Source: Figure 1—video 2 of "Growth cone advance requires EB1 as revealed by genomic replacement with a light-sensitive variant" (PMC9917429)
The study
The authors edit the genome of human induced pluripotent stem cells so that EB1, a protein that binds growing microtubule ends, is replaced by a version (π-EB1) whose two halves come apart in blue light. They differentiate these cells into cortical neurons (i3Neurons) by inducible Ngn2 expression, and use light to ask what EB1 does in developing neurites and growth cones.

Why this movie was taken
It belongs to the characterisation of the edited line without photoinactivation. The neurons carry π-EB1 and also lack the related protein EB3 (π-EB1 EB3-/-). They are not exposed to blue light. Imaging is phase contrast, in greyscale, with no fluorescent marker shown; single panel. The cells grow on a grid of laminin paths on glass. The printed clock is in hours:minutes:seconds and reads 20:25:00 in the last frame; there are 245 frames, so about 5 min apart (worked out, not stated). Scale bar 50 µm.

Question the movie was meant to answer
How do the neurites and growth cones of these edited neurons behave over many hours in the absence of blue light?

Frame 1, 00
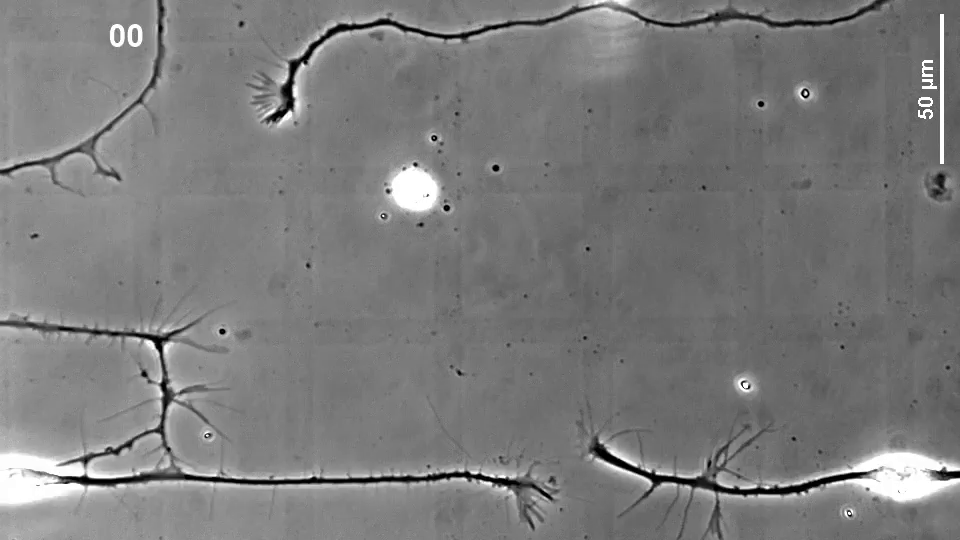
These human cortical neurons are extending neurites along laminin. In neurons generally, bundled microtubules stiffen the shaft and carry its transport, while actin at the tip builds the filopodia and lamellipodia that probe the substrate and pull on it. Growing microtubule ends enter this actin-rich zone, and EB1 on those ends recruits partner proteins that help couple the two systems. Here π-EB1 replaces EB1, and EB3 is missing, so it cannot compensate. Without blue light the two halves of π-EB1 should stay joined, so the movie asks whether the edited neurons still advance, turn and branch over many hours. Phase contrast shows cell shape, not microtubules or EB1.

The neurons are already polarised into phase-bright cell bodies and long, thin, dark neurites. The upper neurite has bent away from its straight course and ends in a growth cone with a fan of filopodia. Along the lower path, two neurites from opposite cell bodies point their tips at each other across a short gap. Filopodia also sprout from the shafts, in a tuft behind the right-hand tip and along the cross-link at left, probably sites of possible branching. The angular course of the left-hand neurites fits guidance by the laminin grid. One frame cannot show which tips are advancing.

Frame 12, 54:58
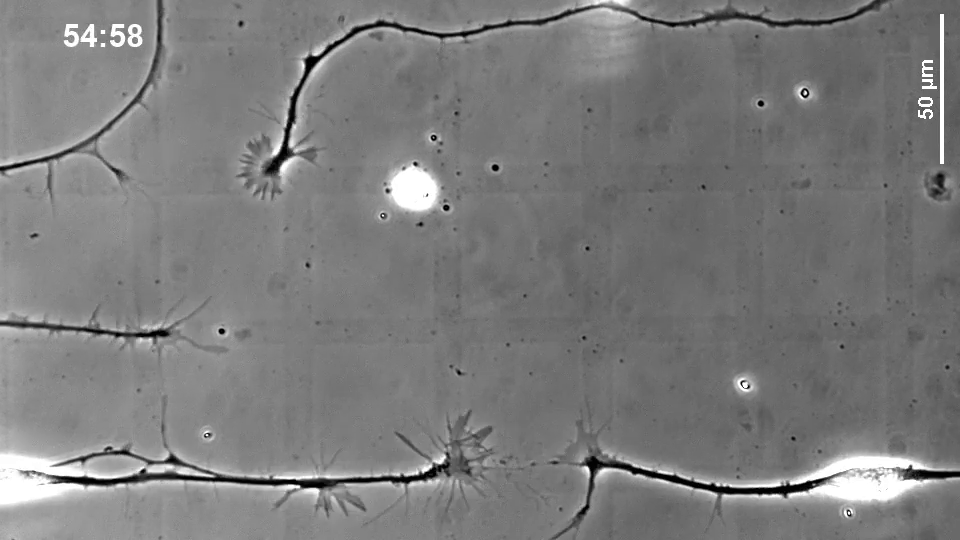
Without blue light, the neurites advance, retract and form new protrusions within an hour. The upper growth cone travels about 20 µm and turns along what is probably a crossing laminin path, leaving a consolidated shaft behind. Such advance probably reflects actin pulling on the substrate while microtubules fill in behind.

The two facing tips meet by about 15 min and stay linked for some 30 min. During that time the left growth cone's fan moves back roughly 50 µm toward its own cell body while a dark cable still spans the gap. The cable thins to a strand by 49:59, and the fan, now broad, regains about 15 µm by the end, with filopodia also sprouting farther back on its shaft. This resembles contact repulsion, in which actomyosin contraction often drives retraction, but the link outlasts much of the withdrawal, so a partly adhesive contact giving way under tension is possible. The right tip holds its position and by the end extends a new process to one side, while its cell body shifts about 10 µm toward it.

The cross-link separates from the middle-left neurite within 10 min and shrinks to a stump on the lower one. Most of the right-hand shaft tuft is gone by 20 min, so it was transient rather than an established branch.

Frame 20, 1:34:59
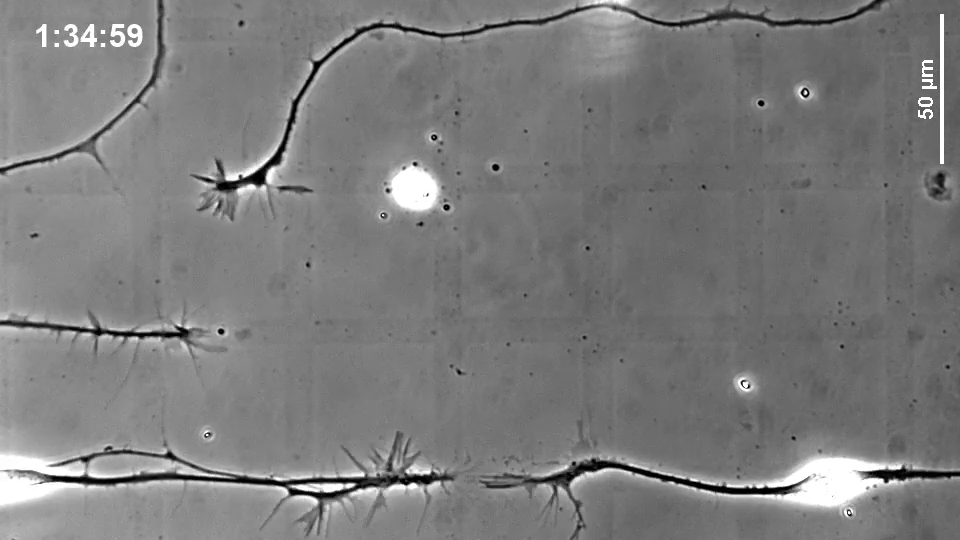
The facing neurites repeat their encounter. The left neurite crosses the gap again within about 15 min, probably along strands left by its first retraction, and stays in contact for at least 10 min. By 1:29:58 it has withdrawn roughly 30 µm. A second cycle strengthens the case for contact repulsion, although tension breaking a weak adhesion remains possible. The right neurite then sends its leading process back along the path toward its neighbour, while its side process shortens. Its cell body moves another 10–15 µm forward, probably pulled by neurite tension or moved by its own motors.

The upper growth cone creeps forward until about 1:20, then spreads both ways where it probably meets a crossing laminin path. The leftward arm becomes the thick leading process, while the opposite arm stays thin, suggesting that microtubules are consolidating one arm. The left shaft's filopodial tuft has persisted and thickened into a branch-like process. The edited neurons can therefore still turn, retract and regrow without blue light.

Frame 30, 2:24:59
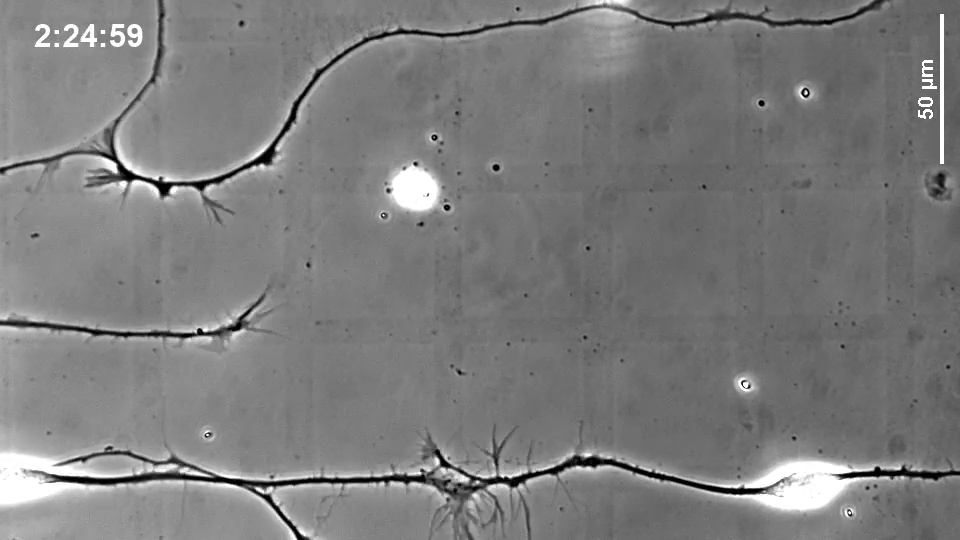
The edited neurons convert exploratory contacts and side processes into longer-lasting structures. The upper growth cone's trailing arm disappears by 1:49:59 as its leftward arm advances, about 35–40 µm over the interval, with the shaft straightening across the old bend. This fits microtubule consolidation of one arm under tension. By about 2:15 it meets a process from the neighbouring neurite; a veil joins them and the neighbour's bend shifts slightly toward the contact, suggesting adhesion and pull.

The facing tips meet again within 5 min, joined by a dark process by 1:39:59. The left shaft beyond its side process thins around 2:00, then darkens again, while a filopodia-rich contact persists to the end. Repulsion is therefore not obligatory; this encounter may be adhesive. The right cell body shifts another 9 µm or so toward it.

The left shaft's side process extends out of view, as either a true branch or a second neurite diverging from the bundle. The middle-left neurite advances roughly 20 µm while losing most shaft filopodia, so protrusion becomes concentrated at its tip.

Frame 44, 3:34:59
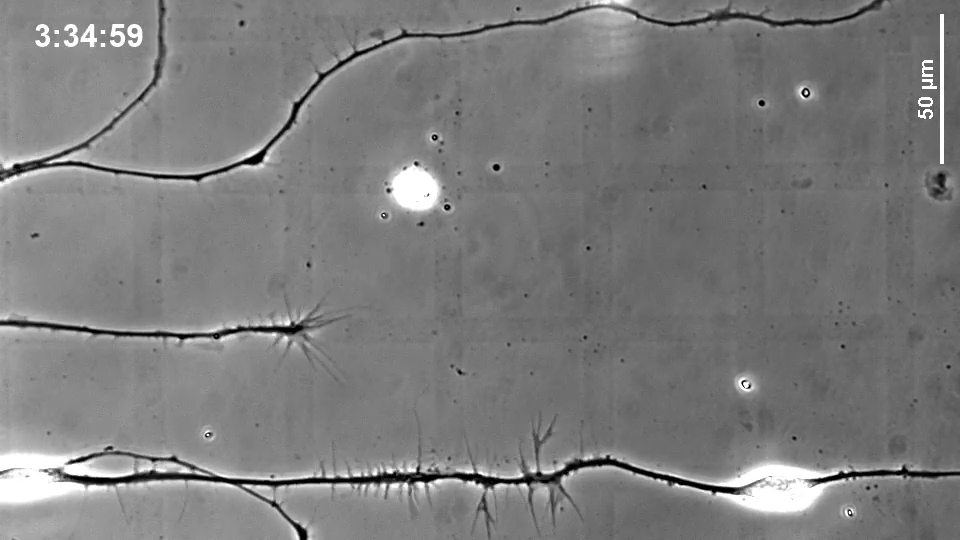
The edited neurons turn contacts into aligned tracks. The upper growth cone leaves its meeting point and advances at least 35 µm along the neighbour's neurite, out of view by about 3:25. The neighbour's bend straightens, and the junction between the two slides along with the advance. This fits adhesive fasciculation plus tension, supporting attachment over repulsion.

Along the lower path, the veil and side loop collapse by about 3:00 into one continuous dark cable. Clusters of filopodia now shift along a longer stretch, so the two tips have probably grown past each other along each other's shafts, though phase contrast cannot separate them. The right cell body creeps another 8 µm or so toward the contact, consistent with pull.

The left side process is traceable across the main shaft from a strand near the cell body, favouring a second neurite over a branch; its swelling moves in and out of view, so it is not anchored. The middle-left neurite advances steadily, about 20 µm, and reorients along its path, with shaft filopodia returning behind the tip.

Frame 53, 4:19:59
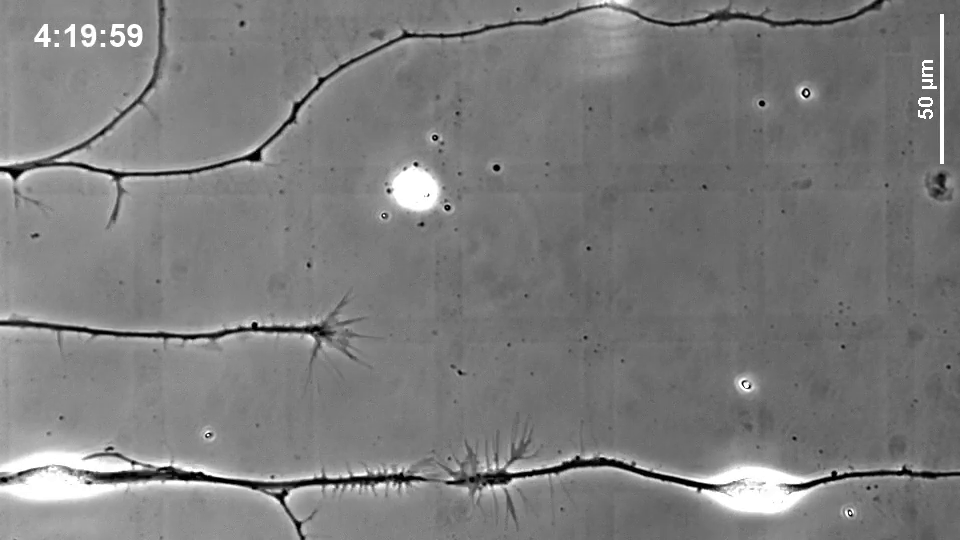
The lower contact proves reversible. The dark cable thins by 3:39:59 and opens by 3:50, leaving thin strands between two blunt, filopodia-rich tips, at most about 20 µm apart. The right tip forks and swings off the path around 4:00–4:10, then realigns, and filopodia nearly bridge the gap again. Such clean parting makes my earlier idea that the neurites had grown well past each other unlikely; a short, weakly adherent overlap fits better. The right cell body still shifts about 8 µm forward, mostly after separation, so the partner's pull is not required. The left cell body also advances, roughly 10 µm.

The left side process now leaves the shaft about 15 µm farther on while its loop near the cell body shortens, suggesting adhesive zippering of two neurites.

Side processes appear on the upper bundle after 4:00, one about 15 µm long by the end, either new branches or growth cones travelling along it. The middle-left tip slows, gaining only about 7 µm.

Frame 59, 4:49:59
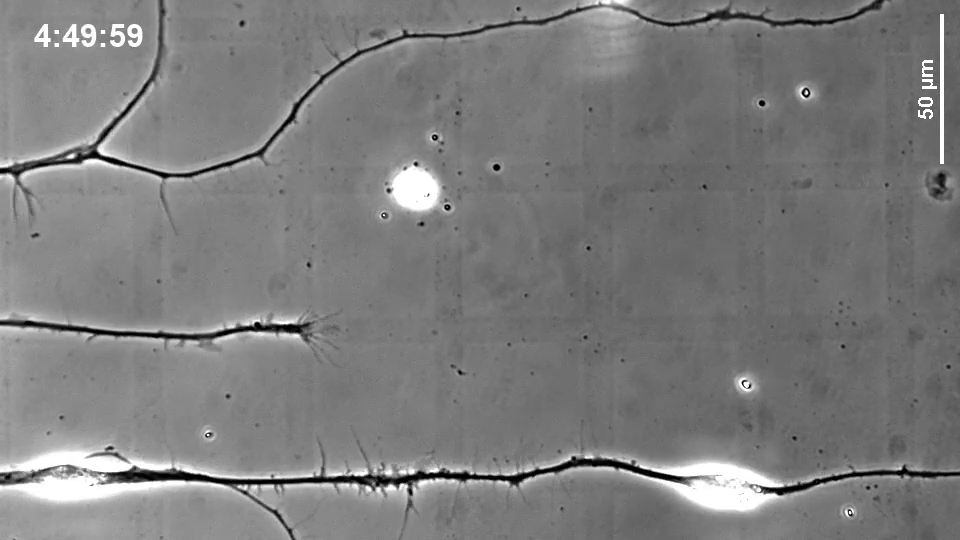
The lower neurites re-form their contact within 5 min, and this time the right growth cone apparently climbs onto its partner. Its filopodial fan travels about 30 µm along the left shaft, fastest up to 4:29:59, then narrows into scattered filopodia on a continuous dark cable. This moving fan revives the substantial overlap my last note called unlikely, though phase contrast cannot trace the hidden tip. The right cell body follows by about 10 µm.

The left side process parts from the main shaft about 15 µm nearer the cell body, and the web at its junction vanishes by 4:34:59, so the earlier zippering has reversed, probably as tension outweighed adhesion. The upper fork does the opposite: its junction shifts about 15 µm outward and the joining neurite straightens, while filopodia flare there and then subside, fitting zippering under tension.

The middle-left growth cone gains roughly 7 µm, then loses about 12 µm after 4:39:59 as its fan shrinks. It meets no neurite, so retraction does not require visible contact.

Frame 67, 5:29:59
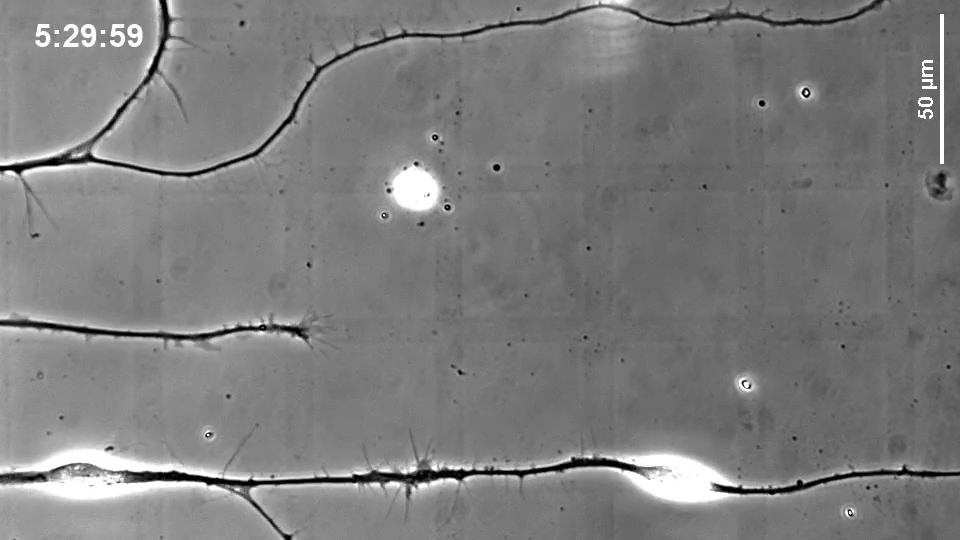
The right neuron moves its cell body fairly steadily along its leading neurite, about 15 µm in 40 min, while the lower contact stays a continuous cable. This is probably somal translocation driven by motors or by tension on the leading side. The overlap now holds far longer than the earlier brief touches, and its filopodia gather into a denser patch, fitting a stabilised adhesion.

Along the upper neighbour's ascending neurite, a thickened, filopodia-bearing region enters the field by 5:05 and advances roughly 25 µm toward the fork. It is probably a second growth cone using that neurite as a track, although a growth-cone-like actin wave within the same neurite could look similar. The thin side process beyond the fork retracts by 5:05, so it was not a stable branch.

The left side process pulls straight, then a web forms by 5:24:59 as its junction shifts outward about 9 µm, suggesting renewed zippering. The middle-left growth cone keeps a small fan without net advance, so it is paused rather than still retracting.

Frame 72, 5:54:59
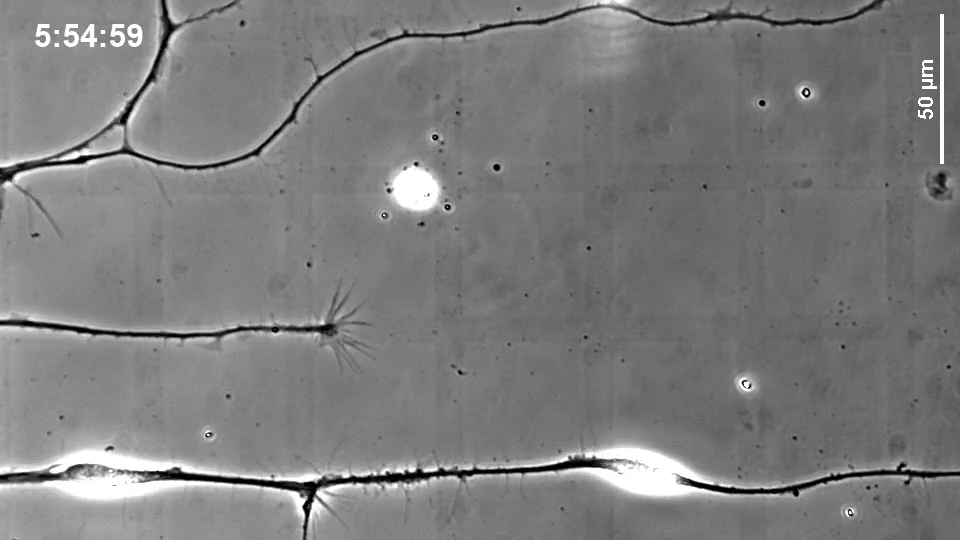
The middle-left growth cone ends its pause without touching another neurite: it reopens a broad fan of filopodia, some over 10 µm long, and advances about 9 µm. Its earlier retraction was therefore temporary, and this neurite keeps its capacity for growth with π-EB1 unexposed to blue light.

Along the lower path, the left shaft and its side process zip together, their junction sliding about 20 µm outward, mostly after 5:40. The side process swings steeply across the path, probably as adhesion and tension settle into a new balance. The contact cable persists, but its dense filopodial patch flattens after a brief side protrusion around 5:40, so maintaining contact does not require that patch. Both cell bodies move toward it, the right by about 12 µm and the left by about 6 µm.

At the upper fork, the joined neurites open into a small loop crossed by a short bridge, as a swelling moves down the ascending neurite, probably a travelling growth cone. Farther up, a side process reaches about 20 µm; it could be a new branch or a diverging growth cone.

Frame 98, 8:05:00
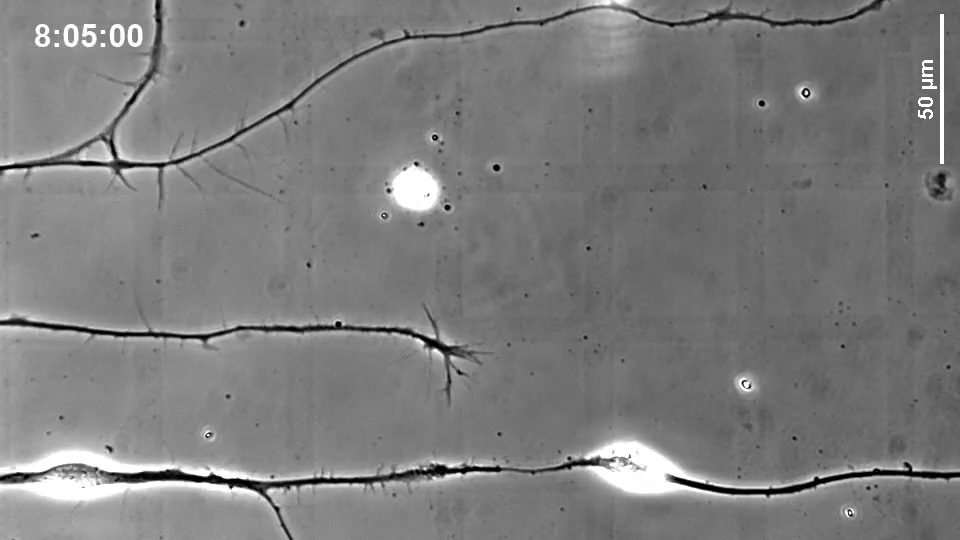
The middle-left growth cone is now in sustained outgrowth. It gains nearly 40 µm at about 0.3 µm/min, leaving a slender shaft behind, then after 7:45 bends toward the lower path as a process nearly 20 µm long extends that way. Neurons without EB3 and unexposed to light can thus both elongate and steer. Actin pulling on the laminin with microtubules filling in behind would explain it.

The lower contact weakens as the right neuron reverses its migration. Its cell body gains about 10 µm by 7:00, then rounds up and gives back about 9 µm, chiefly after 7:25, and the cable beside it thins. The left cell body backs off about 10 µm. The cable may be stretching or losing microtubules, as it thinned before its earlier parting. The side process unzips about 15 µm toward its cell body, mostly between 6:40 and 7:20.

The upper loop zips shut by 6:40 as the sagging neighbour straightens, probably under tension. It reopens around 7:45 with filopodia spreading beyond the fork, probably from another arriving growth cone, though local actin activation is possible.

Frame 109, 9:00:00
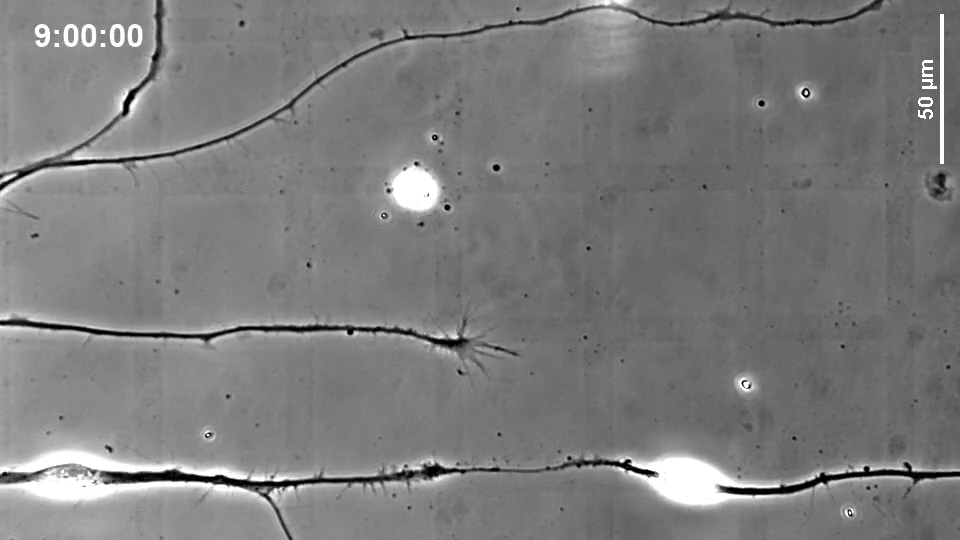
The right neuron speeds up its retreat: its cell body moves about 16 µm farther from the contact, fastest after 8:40, and becomes compact and very phase-bright. The neurite re-emerging between it and the contact is dark and thick, but the stretch nearer the partner stays thin without breaking. The soma is probably being drawn toward its opposite neurite by motors or contractile tension there. Recoil from a weakening adhesion is also possible, but the intact link makes sudden release unlikely.

The middle-left growth cone pauses, gaining only 3–4 µm. It withdraws the process toward the lower path, narrows to a forward spike by 8:25, then rebuilds its fan. That process was therefore exploratory, although the shaft keeps the slight bend made alongside it, so part of the turn was retained.

The upper loop closes by 8:25 as its filopodia shift briefly along the shaft and subside. The neurites straighten, fitting adhesion under tension, but part again farther along, where a filopodial fan appears around 8:40. A dense swelling stays nearly stationary on the ascending neurite, perhaps stalled cargo or a local contraction.

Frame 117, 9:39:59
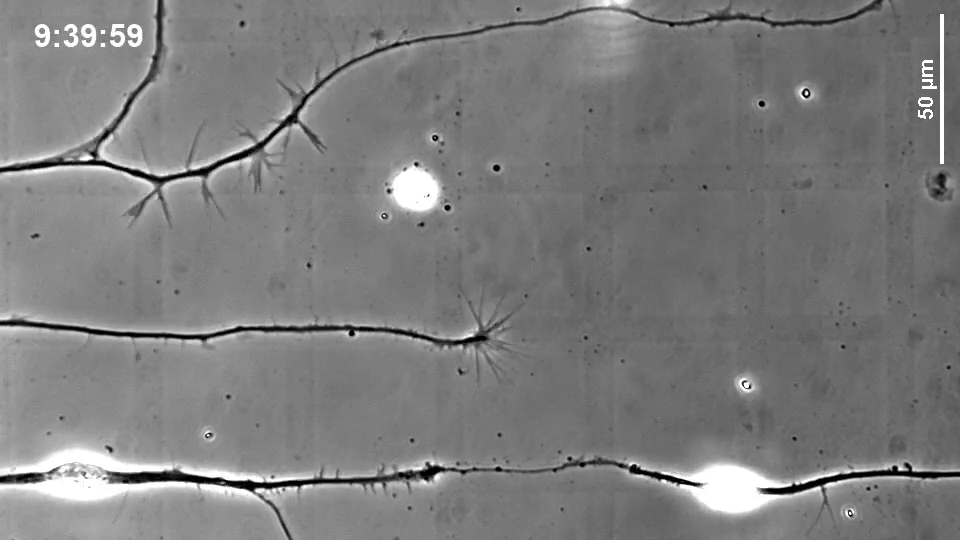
The upper neurite switches on a wave of protrusion. Filopodia flare beyond the fork by 9:05, and their front advances about 45 µm away from the fork, roughly 1.3 µm/min, against the direction in which this neurite's own growth cone first travelled. Behind it the shaft thickens, bows about 7 µm sideways and keeps filopodia, so protrusion spreads over some 60 µm rather than travelling as one compact cone. Actin waves in other young neurons run from cell body to tip (PMC4805541), so this direction favours another neurite's growth cone following the shaft, or one that has turned back, over such a wave. The swelling on the ascending neurite starts moving and reaches the fork by about 9:25, where a small web forms, so my "stalled" reading described only a pause.

The right cell body moves another 13 µm or so away from the contact, mostly after 9:15, while a bead on the shaft behind it shifts only 2–3 µm and the thin link holds. Somal translocation through an anchored neurite therefore fits better than recoil. A forked process about 13 µm long sprouts from its opposite neurite.

The middle-left growth cone gains about 7 µm by 9:15, then holds position with a broad radial fan, probing without committing to a direction.

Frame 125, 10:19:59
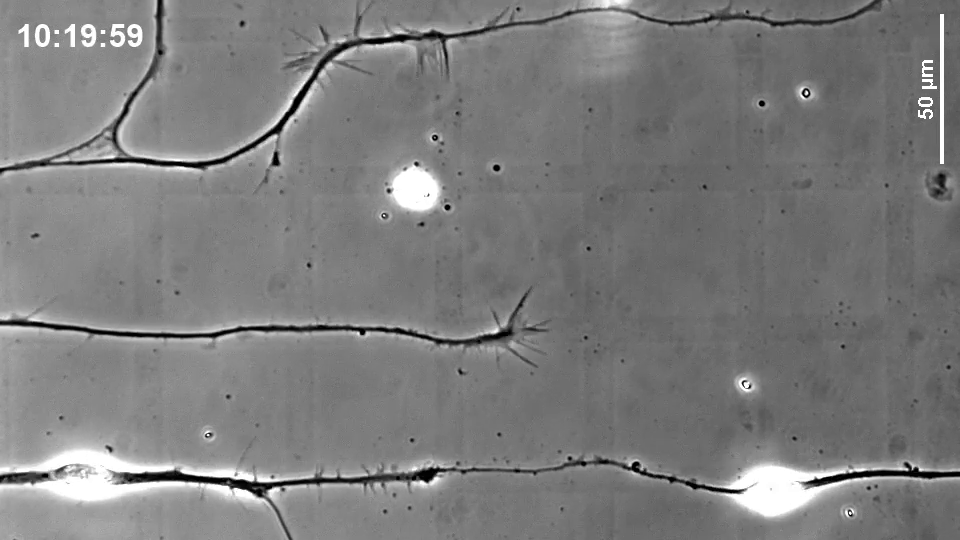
The protrusive front on the upper neurite keeps moving away from the fork, gaining about 50 µm at much the same 1.3 µm/min as before, and it is joined by a second active zone. Filopodia at the lower bend gather into a side process that swells and stalls. Farther on, a broad crown of filopodia at the upper bend splits by 10:14:59 into two fans: one stays at the bend, and the other leads it by nearly 40 µm at the end. So protrusion is not one bounded wave; it may come from two growth cones, or one that has divided. The shaft stays thick up to the front and is thin beyond, which favours a following growth cone laying down a second neurite over a passing actin wave. Its V-shaped bend straightens, probably under tension. At the fork, the junction shifts about 9 µm outward as the web widens.

The right cell body moves another 15 µm away from the contact, mostly after 10:00, while the bead behind it stays put and the trailing neurite lengthens and thins. This strengthens the case for somal translocation along an anchored neurite. The forked process on its opposite neurite disappears by 10:15, so it was exploratory.

The middle-left growth cone shrinks its radial fan by 9:45, then redirects filopodia mainly forward and advances about 8 µm, ending its pause.

